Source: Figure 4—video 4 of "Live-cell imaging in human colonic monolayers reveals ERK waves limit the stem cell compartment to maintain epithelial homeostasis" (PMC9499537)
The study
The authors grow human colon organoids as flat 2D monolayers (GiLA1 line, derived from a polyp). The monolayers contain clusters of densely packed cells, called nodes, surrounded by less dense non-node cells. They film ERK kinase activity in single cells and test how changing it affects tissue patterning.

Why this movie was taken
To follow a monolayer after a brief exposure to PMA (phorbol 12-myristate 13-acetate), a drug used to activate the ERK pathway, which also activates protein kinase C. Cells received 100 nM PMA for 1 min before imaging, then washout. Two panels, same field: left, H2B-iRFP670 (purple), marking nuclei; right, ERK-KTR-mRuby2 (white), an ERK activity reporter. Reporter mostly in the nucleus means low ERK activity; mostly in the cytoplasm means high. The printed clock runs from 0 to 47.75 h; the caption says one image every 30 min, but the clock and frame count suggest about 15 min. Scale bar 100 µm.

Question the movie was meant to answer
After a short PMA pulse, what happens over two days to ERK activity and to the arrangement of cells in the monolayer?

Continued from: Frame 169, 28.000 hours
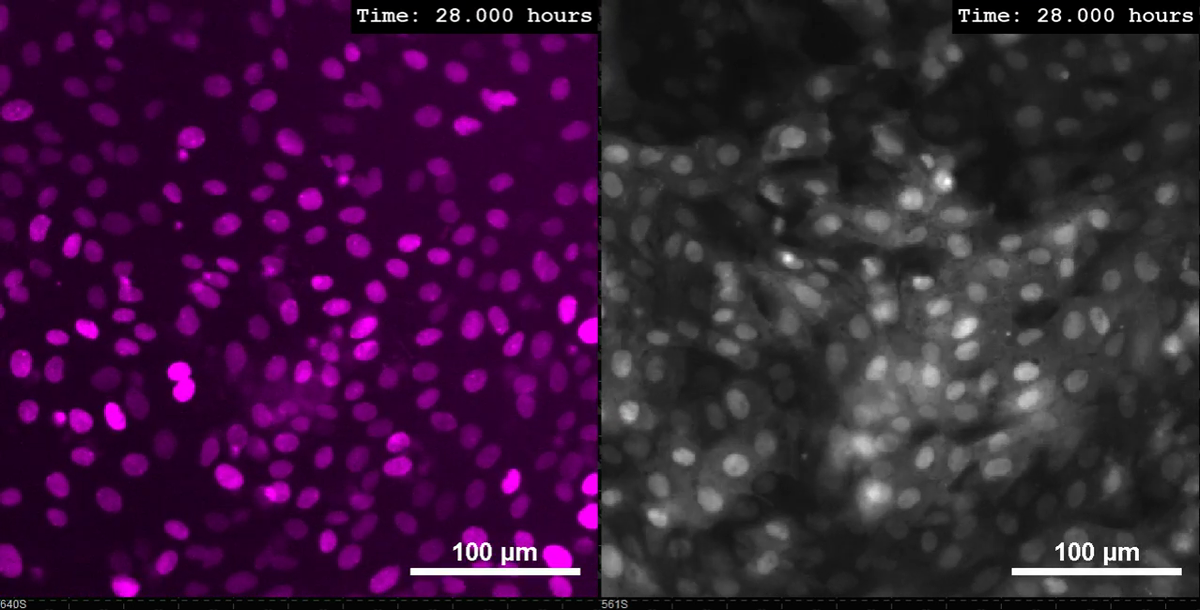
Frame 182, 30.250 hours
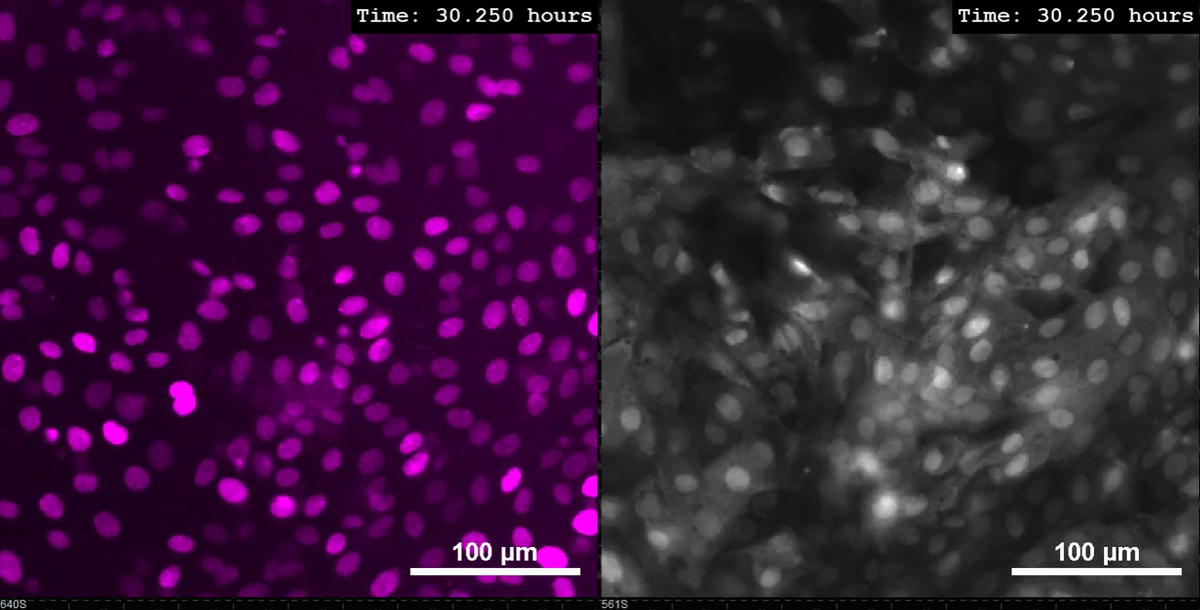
Part of the sheet probably reactivates ERK as the tear beside the former node widens. On the left flank, nuclei start to lose contrast at about 29.5–30 h and the change is clearest at 30.25 h, although their H2B stays sharp, so KTR export fits better than defocus. The change is only partial. In other epithelia, wound edges and stretch raise ERK through EGFR, and that could be happening here. Most readable nuclei above and right of the core stay paler than their cytoplasm, so this is not a sheet-wide pulse.

Cells pull apart around the tear: those above the core move right by about 10 µm, while left-flank cells, including the bright pair that had been nearly fixed, move down by a similar distance. Between them the gap broadens, leaving a bright sliver and, left of it, a cluster whose nuclei separate into a chain. A narrow strand of cells still bridges to the core, probably under tension, and the gap right of it becomes clearer. The compact KTR-bright clump persists below the diffuse core, but no node re-forms.

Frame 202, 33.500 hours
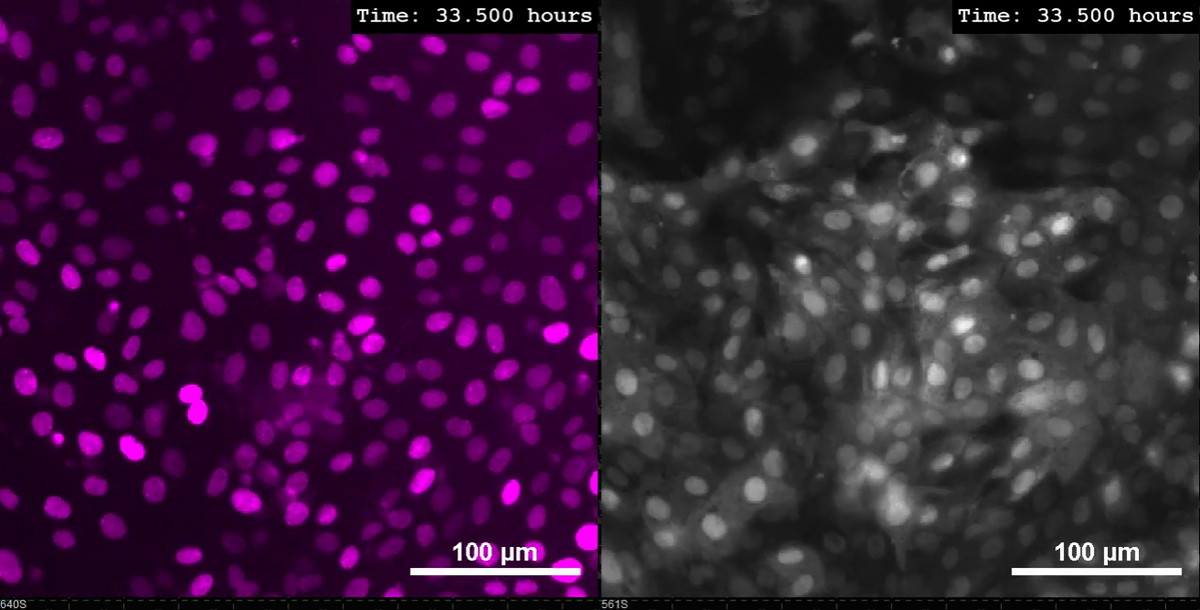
The tear beside the former node ruptures and then closes rapidly. It widens until about 31.75 h, when the strand bridging to the core loses its continuity and nuclei around it blur, suggesting that this part of the sheet lifts or recoils. By 32.25 h those nuclei are sharp again and cells cover much of the gap; by 33.5 h only small openings remain. Such speed points to lifted cells settling back as well as spreading, so some of the earlier "gap" may have been cells out of focus.

Neighbours now converge. Left-flank cells move right by roughly 6–10 µm and many right-hand cells move left by about 8–14 µm, reversing the outward stretch. This probably follows release of tension.

Left-flank ERK largely recovers by 30.75 h, before the tear closes, so that reactivation was local and brief. Nuclear contrast dips again at about 32 h as the sheet snaps back, partly through blur near the tear, and KTR is nuclear in most readable cells by 33 h. The core remains a diffuse haze beside its KTR-bright clump: convergence has filled the sheet without forming a rimmed node.

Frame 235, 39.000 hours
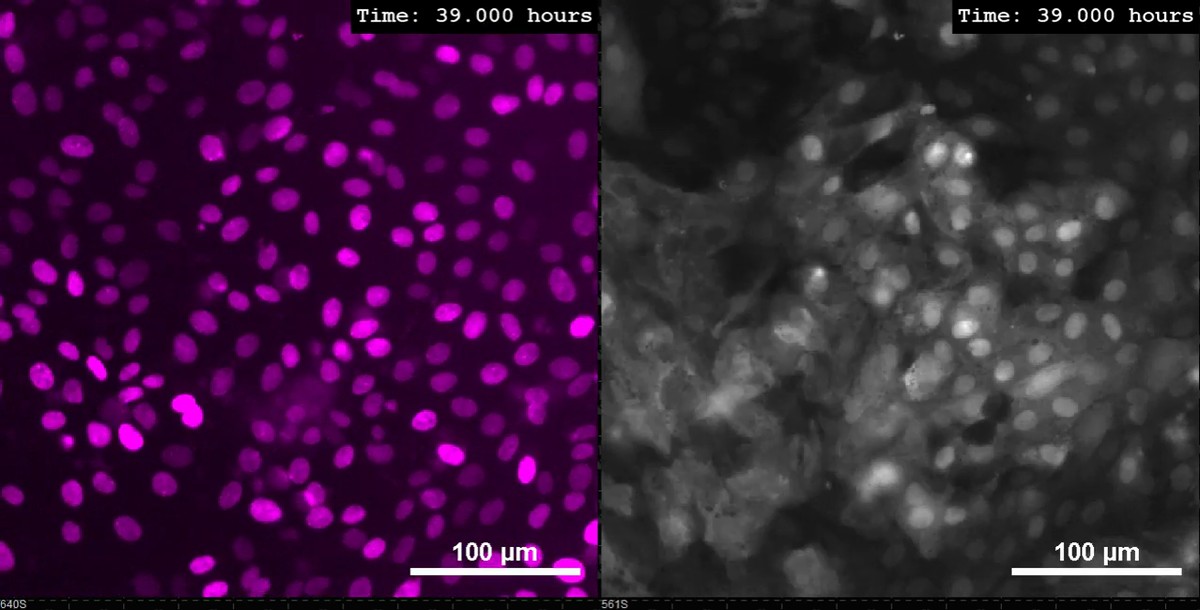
An ERK wave breaks out on the left flank. A shallow loss of nuclear contrast near 36 h recovers by 37 h; then at 38.5 h cells within about 40 µm of one point export the KTR together while their H2B stays sharp. The front advances about 30 µm every 15 minutes, near 2 µm/min, and has reached about 100–130 µm by 39 h. So late after washout, neighbour-to-neighbour signalling is a likelier cause than PMA itself. A small H2B-bright body appears at the centre at 38.5 h and a KTR-bright, star-shaped patch at 38.75 h, suggesting a dying or extruding cell as the source. In MCF10A epithelium, apoptotic cells trigger such radial waves through metalloproteinase and EGFR signalling (PMC11308913).

The flank tightens after it activates: a ring of nuclei about 50 µm from the centre at 38.5 h lies near 42 µm by 39 h, and the inner nuclei point inward as a rosette. ERK therefore precedes this convergence. The crowding has no smooth rim, so it is not a node.

Right-hand cells drift outward by about 5 µm, up to about 15 µm. Right of the core, what looks like a gap at 38 h is a low-reporter cell in mitosis: its dim nucleus condenses at 37.75 h, forms a plate and splits by 38.75 h.

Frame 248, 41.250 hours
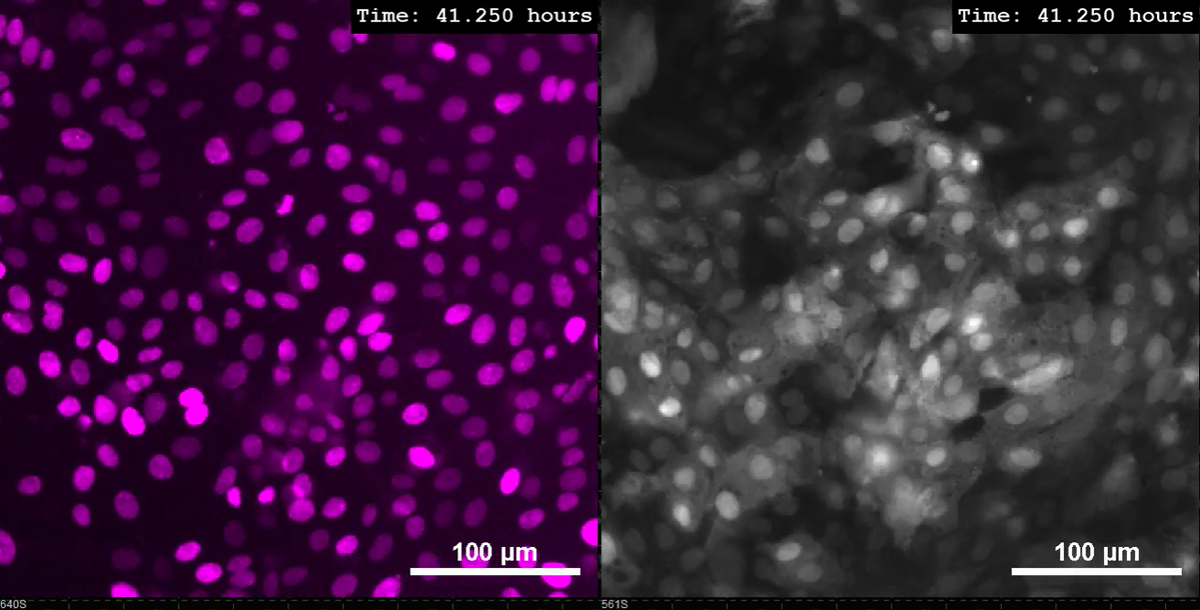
ERK switches off again across the left flank, so the wave was a passing pulse. By 39.75 h many nuclei there are paler than their cytoplasm, and the KTR stays nuclear through 41.25 h, so kinase input has dropped and phosphatases probably reset the reporter. A smaller activation follows at the lower core. A dim nucleus there turns into a small H2B-bright spot at 40.25 h, KTR-bright cytoplasm draws into a star around it by 40.5 h, and cells within about 40 µm lose nuclear contrast until 41 h. This probably marks another dying cell signalling to its neighbours, though stacking limits that reading.

The epithelium is also proliferating. Four nuclei condense and divide: above and right of the bright pair by 40.25 h, near the upper-left edge by 40.25 h, below the core by 40.5 h, and near the right edge by 40.75 h. They lie both inside and outside the area the wave crossed, so mitosis cannot be tied to it.

The left-flank crowding persists without a rim. H2B-marked nuclei occupy the KTR-dark upper margin, so low-reporter cells line it.

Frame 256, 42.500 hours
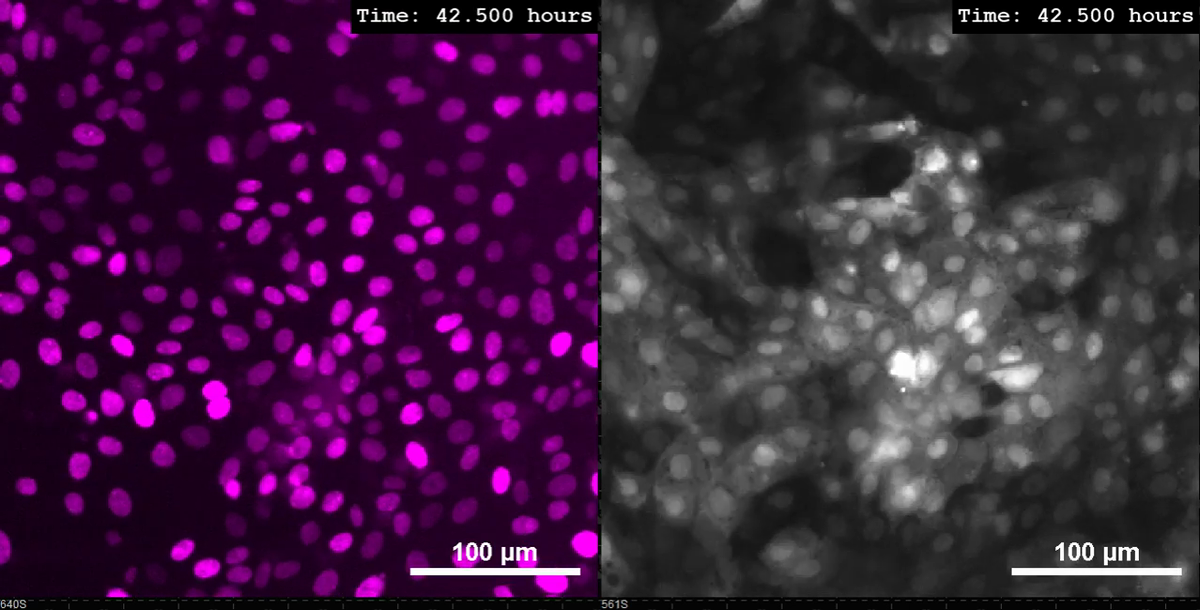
Another ERK wave spreads from the former node, and the epithelium draws in toward its source. An intensely KTR-bright body appears in the core by 41.5 h beside a nucleus that becomes compact and H2B-bright. Cells within 70 µm lose nuclear KTR by 41.75 h, those 70–100 µm away by 42 h, and those at 100–130 µm, on the left flank, by 42.25 h, while the inner cells are already recovering. The flank is therefore activated as the front passes outward rather than by an independent pulse. The bright body persists beside small specks and probably marks a rounding, dying or extruding cell rather than ERK activity.

Left-flank cells, including the bright pair, move steadily right by about 8–13 µm, and right-hand cells move left by about 3–7 µm. Cells within 150 µm of the body thus close in by roughly 5–6 µm, against the direction the wave travels. Contractile tension or collective crawling could drive it. Crowding increases toward the core but builds no smooth rim.

Cells are still turning over. The condensed nucleus upper-left of the core splits by 41.75 h, and a dim, low-reporter nucleus far lower-left divides by 42 h.

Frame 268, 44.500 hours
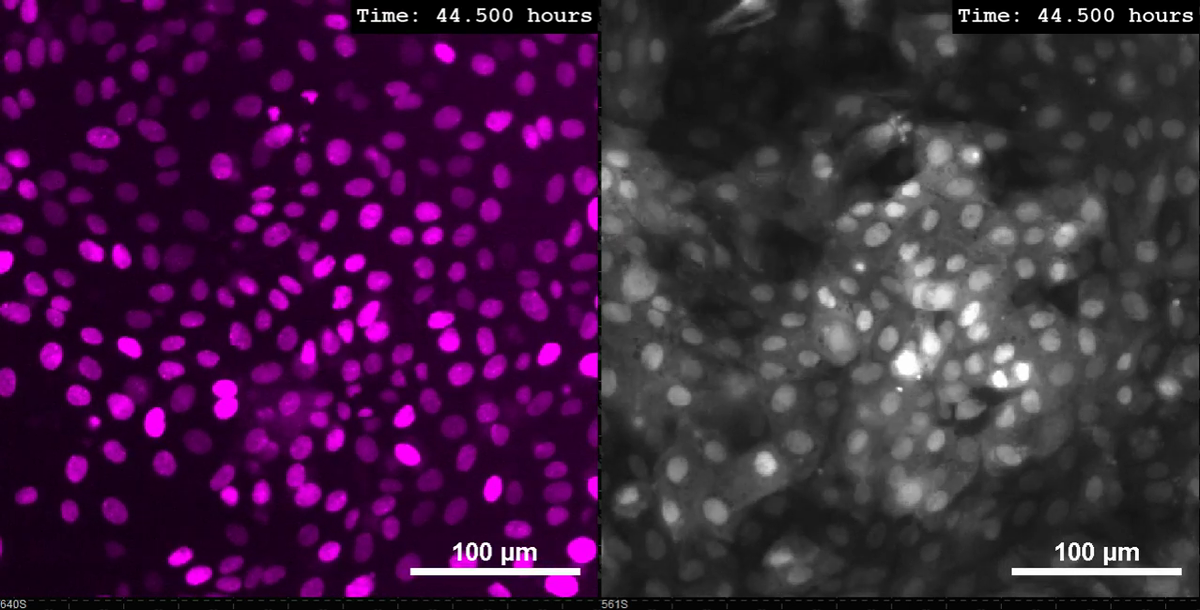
ERK falls across both regions that the wave crossed. Left-flank nuclei that blended into the cytoplasm at 42.5 h stand out again by 43.25 h, and by 44.5 h the KTR is nuclear in most readable cells around the core and on the flank. That last flank pulse was therefore short, under about an hour.

The epithelium keeps proliferating, with three more divisions. Right of the core, a cell forms a tight H2B plate at 42.75 h and splits by 43.25 h; another just to its left divides by 44.25 h, and a third, in the low-reporter upper margin, reaches anaphase at 44.5 h. The first cell rounds into an intensely KTR-bright body, and its daughters have bright nuclei, so some KTR-bright rounded bodies I read as dying or shed may have been mitotic. The one at the core persists undivided, so that explanation fits it poorly.

Left-flank and right-hand cells still converge by roughly 4–8 µm. Crowding and added cells have not rebuilt a smooth-rimmed mound.

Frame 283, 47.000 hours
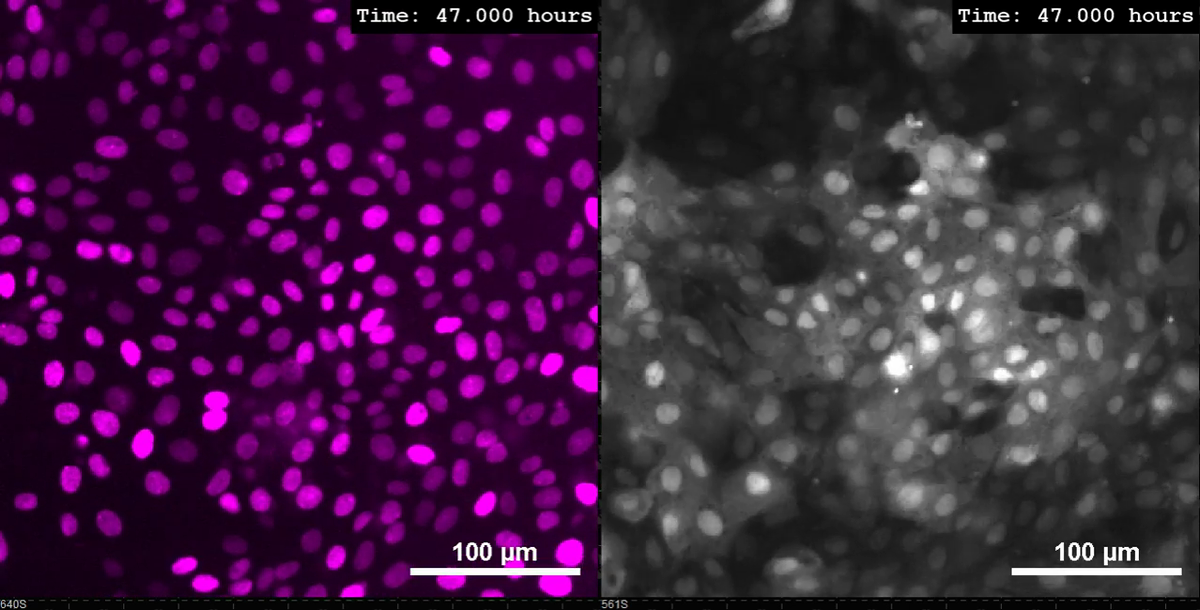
The epithelium keeps adding cells while its pull toward the former node relaxes. Above and right of the bright pair, a mottled nucleus condenses into an H2B plate by 45 h and has split by 45.25 h. A second cell near the left edge divides between 45.75 and 46.25 h, and a third, upper-left of the core, reaches anaphase at 47 h. The third lies in a KTR-dark patch, and a dim nucleus occupies another, so these are low-reporter cells rather than holes.

The bright pair moves left and down by about 8 µm, other flank cells move down by up to about 15 µm, and some cells right of the core move right by about 7 µm. This reverses the convergence, probably because tension or crawling changes.

Left-flank nuclei lose KTR contrast at 46.25–46.75 h and partly regain it by 47 h, suggesting another weak, local ERK pulse. Two days on, ERK is mostly low with intermittent activity, and no rimmed node has re-formed.

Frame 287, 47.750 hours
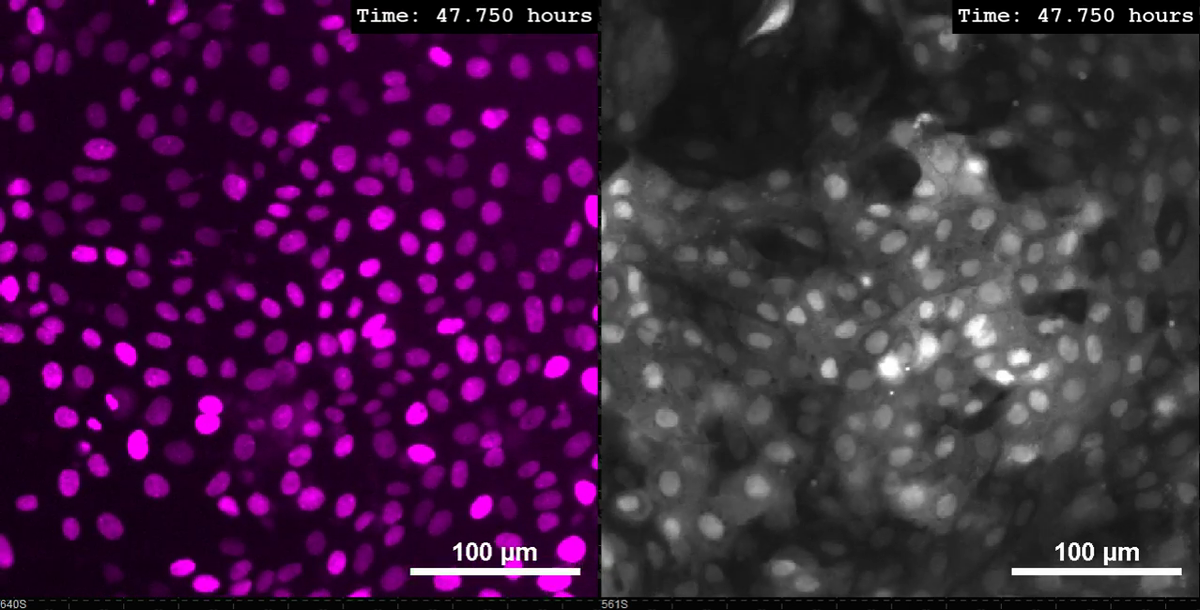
The epithelium ends the movie in low ERK and still dividing. The left-flank pulse fades: KTR-bright nuclei stand out again there by 47.75 h, as they do around the core.

Left of the bright pair, one cell gathers its chromosomes by 47.25 h, with a few still outside the plate, and its daughters separate by 47.75 h, so mitosis is fast here. The pair of chromosome sets seen upper-left of the core at 47 h has moved apart into two small nuclei. Further left, a large dim nucleus in a KTR-dark patch condenses into a mottled figure, probably entering mitosis, which again identifies such patches as cells rather than holes.

The bright pair and some neighbours drift left by about 4–5 µm while most of the sheet stays put. Over two days, a brief PMA pulse was followed by sheet-wide ERK activation and node collapse. ERK mostly fell within hours, yet no rimmed node returned. The change in tissue state outlasts the main ERK response, but PKC's effects on junctions and actin could contribute.

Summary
This colon epithelium keeps a dense, rimmed node within a flatter sheet, and a brief PMA pulse breaks that arrangement. PMA activates PKC, which can feed into Ras–Raf–MEK–ERK, while PKC also acts on junctions and actin. At 0 h the node is intact and ERK is patchy. Within 15 minutes the flank cells export the KTR, showing ERK activation; this eases by 1 h and rises again at about 2.25 h. The node loses its rim by 0.75–1.25 h and becomes an irregular clump by 2–2.5 h as nearby nuclei fragment. ERK falls unevenly, clearly by 4.25 h, and the KTR is mostly nuclear from about 11–16 h, probably through feedback and fading PKC input. The clump disperses for a day, leaving separable nuclei and a diffuse core by 24.75 h. Against this low background, brief ERK waves spread through groups of cells at about 19.5, 38.5 and 41.5 h, and cells draw in toward the sources of the last two. Divisions appear from about 38 h. At 47.75 h nuclei are spread through a flat sheet without a rimmed node.

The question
Partly answered. The course of events is clear: ERK rises across the readable sheet by 0.25 h, has a second rise near 2.25 h, falls over the following hours (4.25 and 11 h), and is then mostly low with local waves (38.5 h). The node collapses by 2.5 h, disperses by 24.75 h and has not re-formed at 47.75 h, so the altered arrangement outlasts the main ERK response. Companion movies of untreated sheets keep a recognisable node for 10 and 23.5 h, and a second PMA-treated field also exports the KTR, loosens and sheds nuclear fragments, so PMA is the likely trigger. The pathway is not settled: there is no MEK-inhibited control, no pre-drug frames and no untreated two-day movie, and PKC could act without ERK. Stacking hides ERK inside the node, and dark low-reporter cells make some apparent gaps unreliable.

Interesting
1. Late ERK waves start around single points. At 38.5 h the front spreads at about 2 µm/min from a small H2B-bright body, and neighbours then close in from about 50 to 40 µm; a KTR-bright body at 41.5 h behaves similarly. Dying cells probably start them, as in a companion movie with cleaved caspase 3 and in MCF10A epithelium (PMC11308913). I am confident of the waves, less so of death as the source, and the pulses near 30 and 46.5 h are weak. Add a caspase reporter with EGFR or metalloprotease inhibitors and untreated sheets.

2. Divisions cluster late. Fourteen are visible after 37.5 h, in a sheet with mostly low ERK, while the same search found no clear one between about 5.5 and 37.5 h. Recovery from a PMA-induced arrest, or node loss spreading proliferative competence, could explain this. Confidence in the rise is fairly high, in the cause low. Count mitoses in untreated sheets and add EdU and stem-cell markers.

3. Nuclei fragment around the collapsing node from about 1.25 h, so death removes some cells alongside spreading, and ligands from these cells might feed the second ERK rise. Confidence is moderate, since the share lost is unknown. Use a caspase reporter, z-stacks and lineage tracking, with and without caspase, PKC or MEK inhibitors.

